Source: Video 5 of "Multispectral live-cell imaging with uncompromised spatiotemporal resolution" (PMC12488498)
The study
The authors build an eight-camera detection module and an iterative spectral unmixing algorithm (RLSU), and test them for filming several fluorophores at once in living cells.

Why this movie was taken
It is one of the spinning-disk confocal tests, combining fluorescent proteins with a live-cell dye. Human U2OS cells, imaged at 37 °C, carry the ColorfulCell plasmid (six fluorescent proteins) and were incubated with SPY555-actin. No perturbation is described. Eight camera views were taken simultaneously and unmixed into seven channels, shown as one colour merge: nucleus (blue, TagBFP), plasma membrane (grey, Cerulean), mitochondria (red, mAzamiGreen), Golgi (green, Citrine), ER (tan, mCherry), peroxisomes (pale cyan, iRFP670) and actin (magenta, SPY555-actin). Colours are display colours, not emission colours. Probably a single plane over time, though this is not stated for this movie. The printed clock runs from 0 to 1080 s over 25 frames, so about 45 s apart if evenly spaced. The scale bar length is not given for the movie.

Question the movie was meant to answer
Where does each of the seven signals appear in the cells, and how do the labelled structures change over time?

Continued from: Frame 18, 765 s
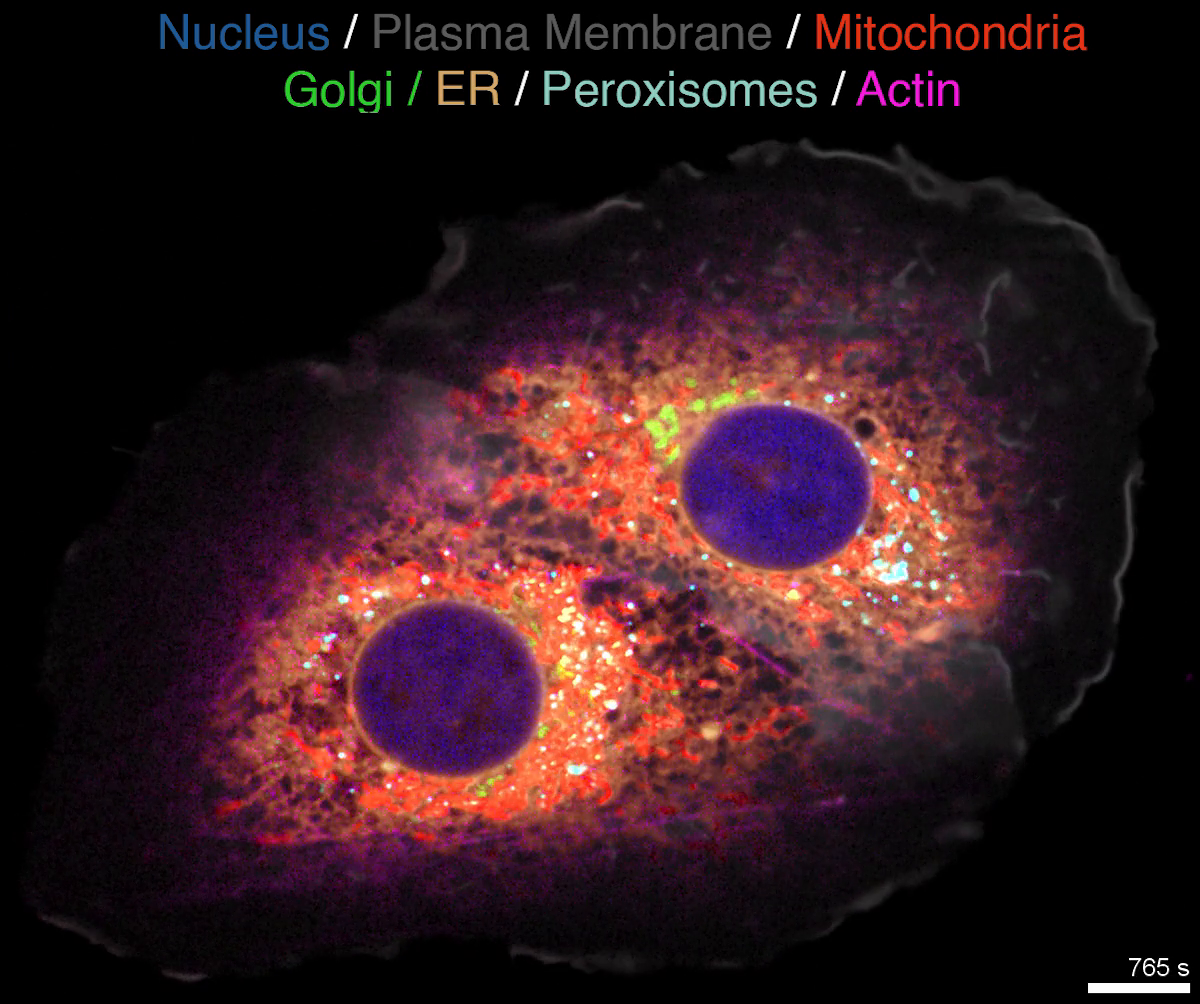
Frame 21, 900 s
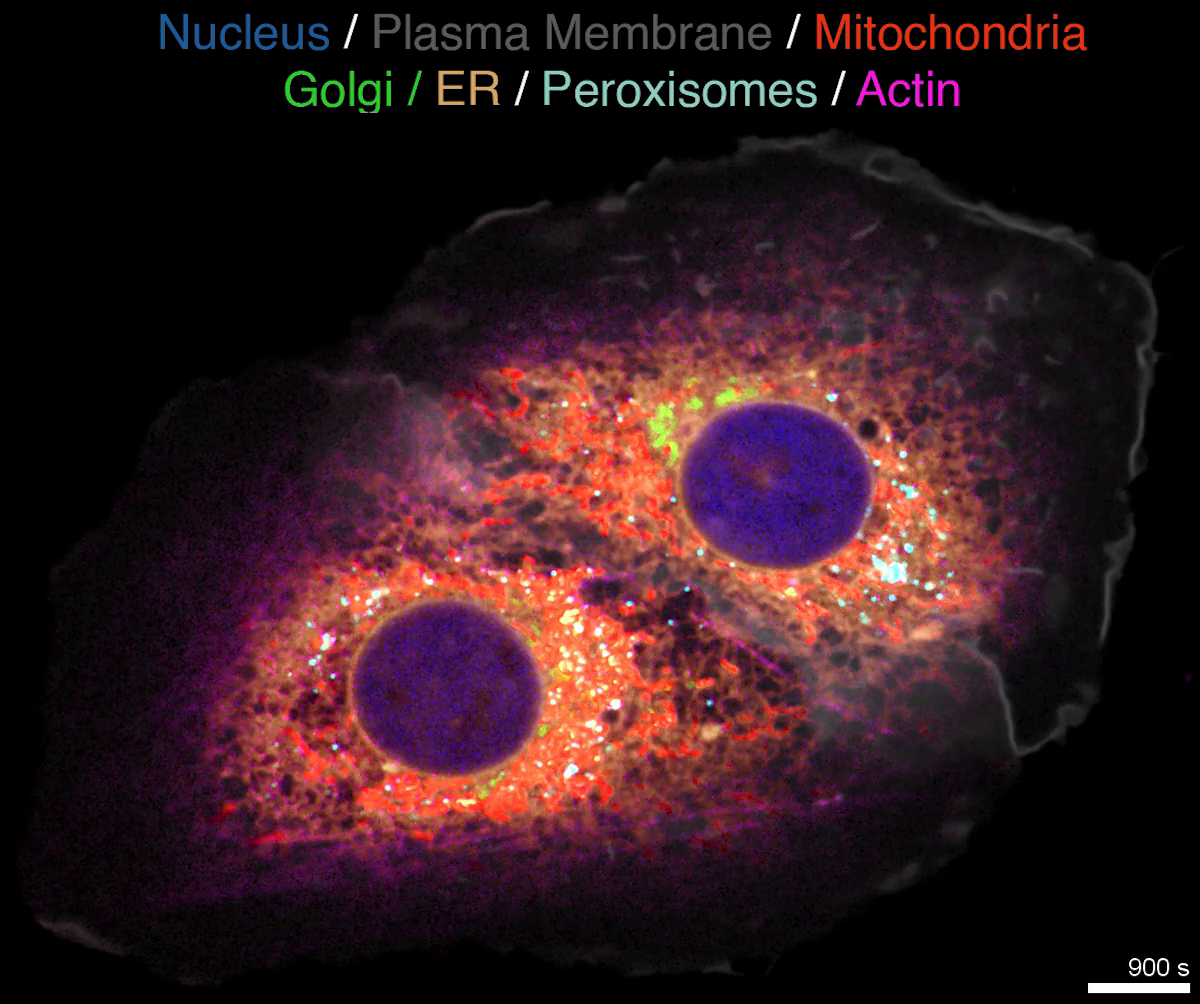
The outer cell's margin swaps phases again: the upper-left side, steeply folded at 765 s, flattens into thin sheet by 810 s, while the rounded far corner sharpens to a point. A fine membrane thread projects from this corner by 855 s and persists, either a filopodium or a retraction fibre left as the edge pulls in. The long inner fold behind it breaks into short pieces, fitting a ruffle collapsing rearward.

On the lower flank, the outer cell spreads until by 810 s it meets the rounded lobe's border, which stays sharp and runs into the second cell's margin. The lobe is therefore probably the second cell's lamella overlapping its neighbour.

Inside, nuclei, Golgi and the multi-marker cluster hold position, and mitochondria shift only locally. ER gaps open somewhat in the outer cell's peripheral ER by 900 s, back to about their extent at 0 s, while those in the second cell's foamy region do not change; this is ordinary local ER remodelling or a slight change of plane, not a response shared by both cells.

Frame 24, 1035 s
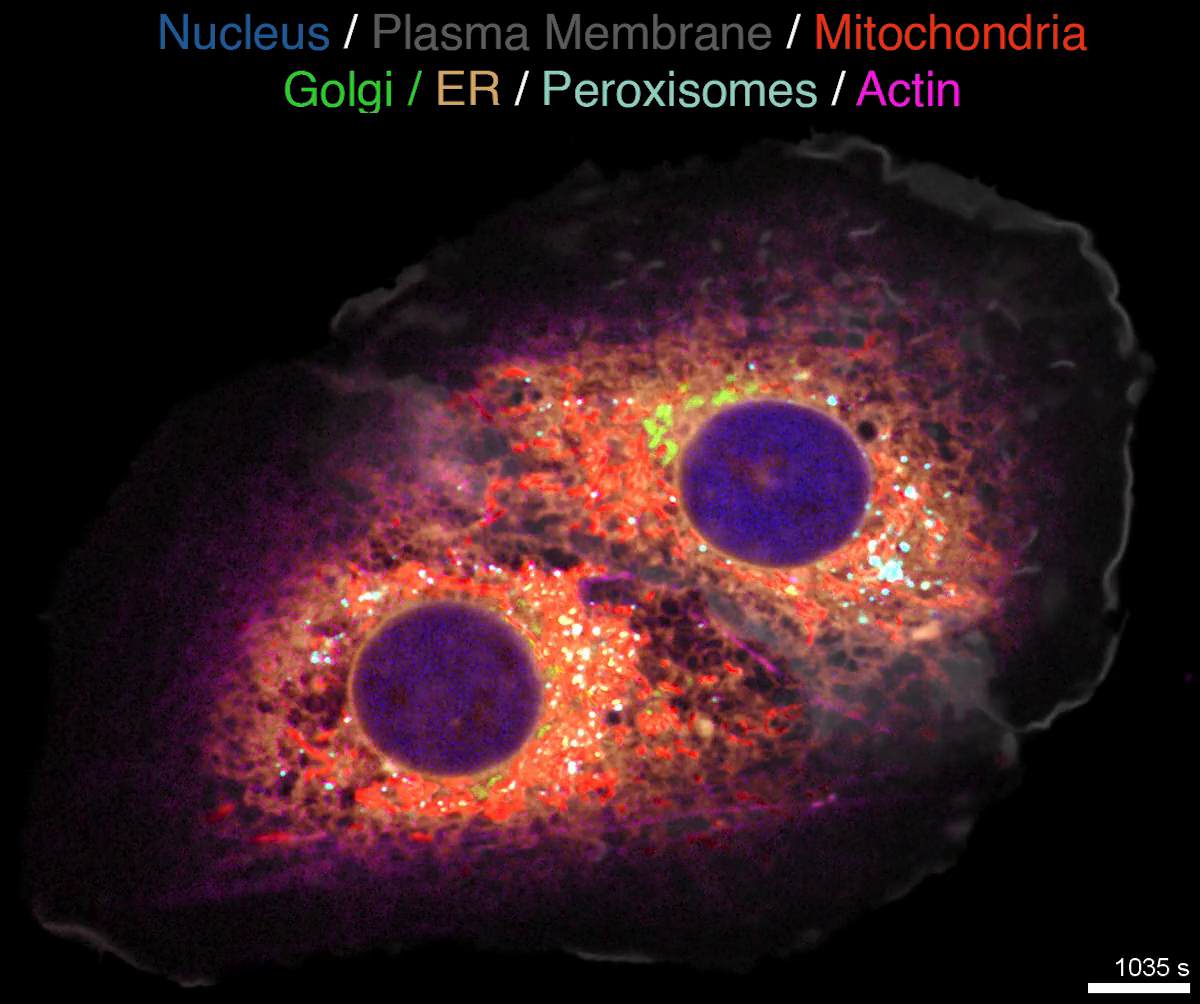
The outer cell reverses its margin once more: the far corner pulls in and rounds while the side nearest its neighbour spreads. The point holds at 945 s, then by 990 s becomes a blunt arc set further inward, and its fine membrane thread is no longer visible. Over the same step, the upper-left sheet pushes toward the second cell and gains a thick plasma-membrane rim, while a broad band develops along the top. Neighbouring segments probably still switch locally between actin-driven protrusion and retraction.

At the overlap, the second cell's lobe keeps its sharp border at 945 s, thickens it into a broad membrane patch by 990 s, and by 1035 s retains only the lowest stretch of the line, with the patch further back. Its edge may be folding rearward and withdrawing, while the outer cell's own rim remains clear.

Beside the second cell's foamy ER, the loose mitochondrial patches left by the broken wedge draw into one compact clump by 945 s that then persists; the single rods deeper in the foam stay separate and nearly still. Organelles therefore regroup locally without any front advancing. Nuclei and the main Golgi cluster stay put.

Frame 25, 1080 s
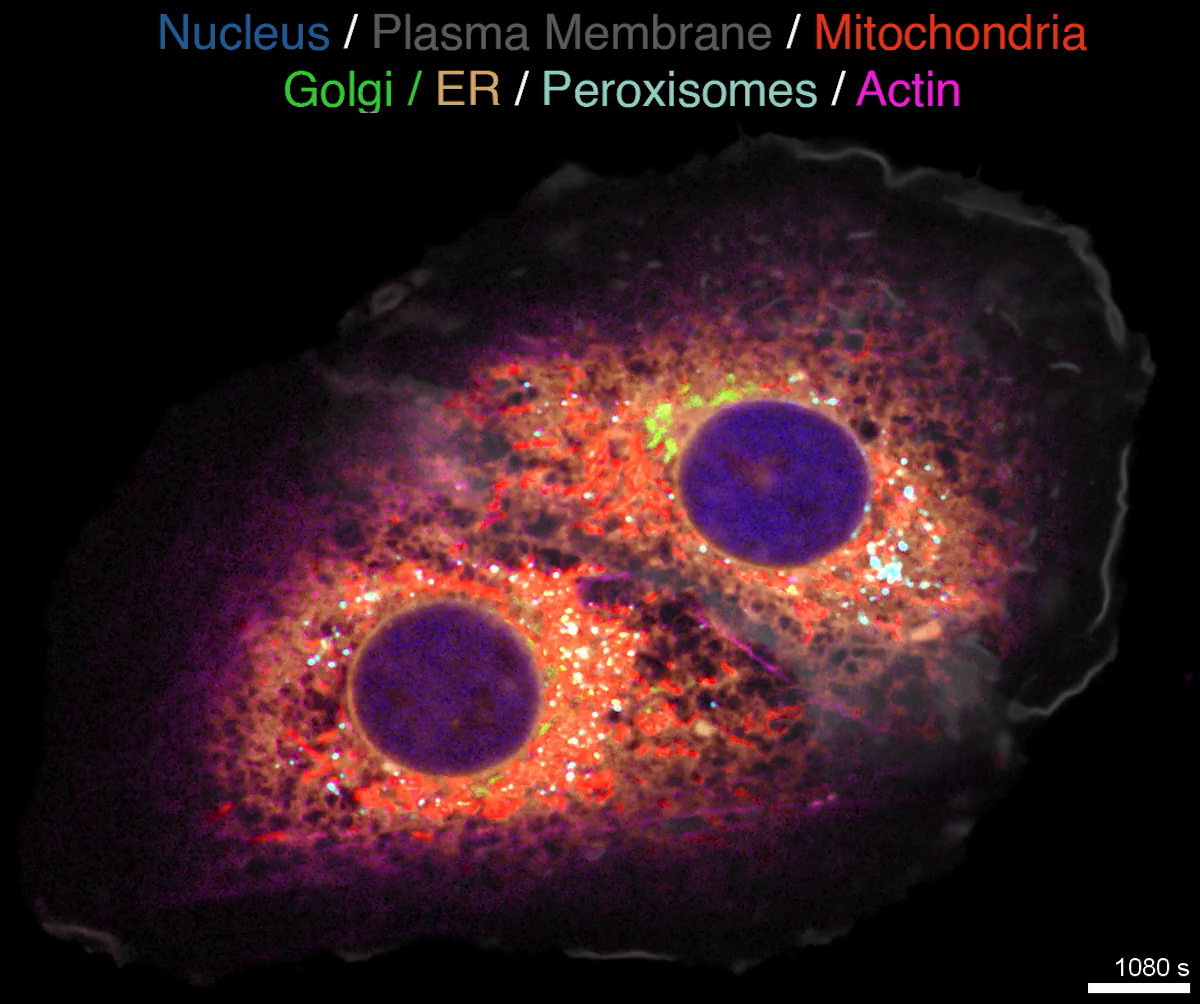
The outer cell's margin is still cycling in its last 45 s, with neighbouring stretches again doing different things. The thick plasma-membrane rim on the side nearest its neighbour breaks into a small loop and fragments, so the spreading seen there at 990 s is giving way to folding. The broad band along the top narrows, and the far corner pushes out again into a small point, leaving the rim below it discontinuous. This speed suits local actin-driven protrusion and ruffle collapse. The last stretch of the second cell's lobe border disappears, leaving only a diffuse patch, and its lower-left rim shortens.

Peroxisomes beside the second cell's nucleus, on the side away from the seam, loosen from a tight group, consistent with small independent movements, whereas the outer cell's larger peroxisome group stays together. The second cell's mitochondrial clump and multi-marker cluster persist, the latter still unidentified. The ER network shows no clear change. After 18 minutes, both nuclei, the compact Golgi and the seam's actin bundle remain in place and the pair's footprint has stayed within about 2% of its starting area, so the edge has turned over repeatedly around a stable interior.

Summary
Two U2OS cells keep a stable central organelle layout while their edges continually turn over. The outer cell's plasma membrane starts ragged (0 s), smooths into a rim and thin sheet (225 s), then alternates between folding (360, 630 s) and spreading (495, 765 s). By 900 s its far corner is pointed; it rounds by 990 s and sharpens again by 1080 s. Neighbouring segments change out of phase, the pair's footprint stays within about 2%, and neither cell crawls. This fits local actin protrusion, adhesion and contractile pull, though the movie tests none of these. The second cell's lower rim also forms by 225 s and breaks up by 630 s.

Inside, both nuclei, the compact Golgi and the actin bundle at the seam hold position throughout. The second cell's mitochondria regroup without advancing: a pointed wedge forms by 225 s, breaks into patches by 720 s and compacts into a clump by 945 s. Its small peroxisome ring at 630 s disperses by 720 s, whereas the outer cell's peroxisomes slowly gather into one larger group. The lobe at the outer cell's lower flank is probably the second cell's lamella overlapping its neighbour.

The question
Partly. The 0 s frame already places the markers: TagBFP in nuclei, the ER network around and between them, perinuclear mitochondria, scattered peroxisomes, a juxtanuclear Golgi in the outer cell, actin in bundles, and plasma membrane clearest at margins and folds. Frames at 225, 630, 900 and 1080 s show fast edge remodelling, local organelle movement and stable nuclei and Golgi.

The second cell's multi-marker puncta and reddish nuclear patches leave marker separation uncertain, and the display is saturated around those puncta. The displayed nuclear signal falls by about 30% over the movie and the peripheral actin-dye signal by about half in the first 6 minutes while organelle detail stays sharp, so bleaching is likelier than focus loss or actin disassembly. Without single-channel views or depth, the merge cannot settle overlap, organelle contact, or fission versus movement out of plane.

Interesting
1. The second cell combines scattered Golgi pieces with a persistent cluster of multi-marker puncta, whereas its neighbour has a compact Golgi. A companion six-marker movie without the actin dye shows similar bright perinuclear overlap and dispersed Golgi pieces, so the dye is not needed for this look. The puncta could be lysosomes, where mCherry stays fluorescent [PMC3931630], or peroxisomes over mitochondria. Low confidence; crosstalk and display saturation are possible. Single-colour controls, LAMP1 staining and comparison across expression levels would test this.

2. The outer cell's margin alternates every few minutes, and neighbouring stretches differ, suggesting local protrusion–ruffling cycles. The reversals are clear, but regular timing is not established. Edge kymographs at shorter intervals, with an adhesion marker and Arp2/3 or myosin inhibition, would test the mechanism. A fluid-phase dextran would show whether the small membrane loops are macropinosomes.

3. In the outer cell, the largest touching group of peroxisomes grows from roughly a quarter or less of their bright area in most frames up to 405 s to about two-fifths after 675 s. Shared tethering or microtubule transport could gather them; crowding in one optical plane could look the same. Moderate confidence in the grouping, low in the cause. Z-stacks with single-peroxisome tracking, and microtubule depolymerisation, would separate these.

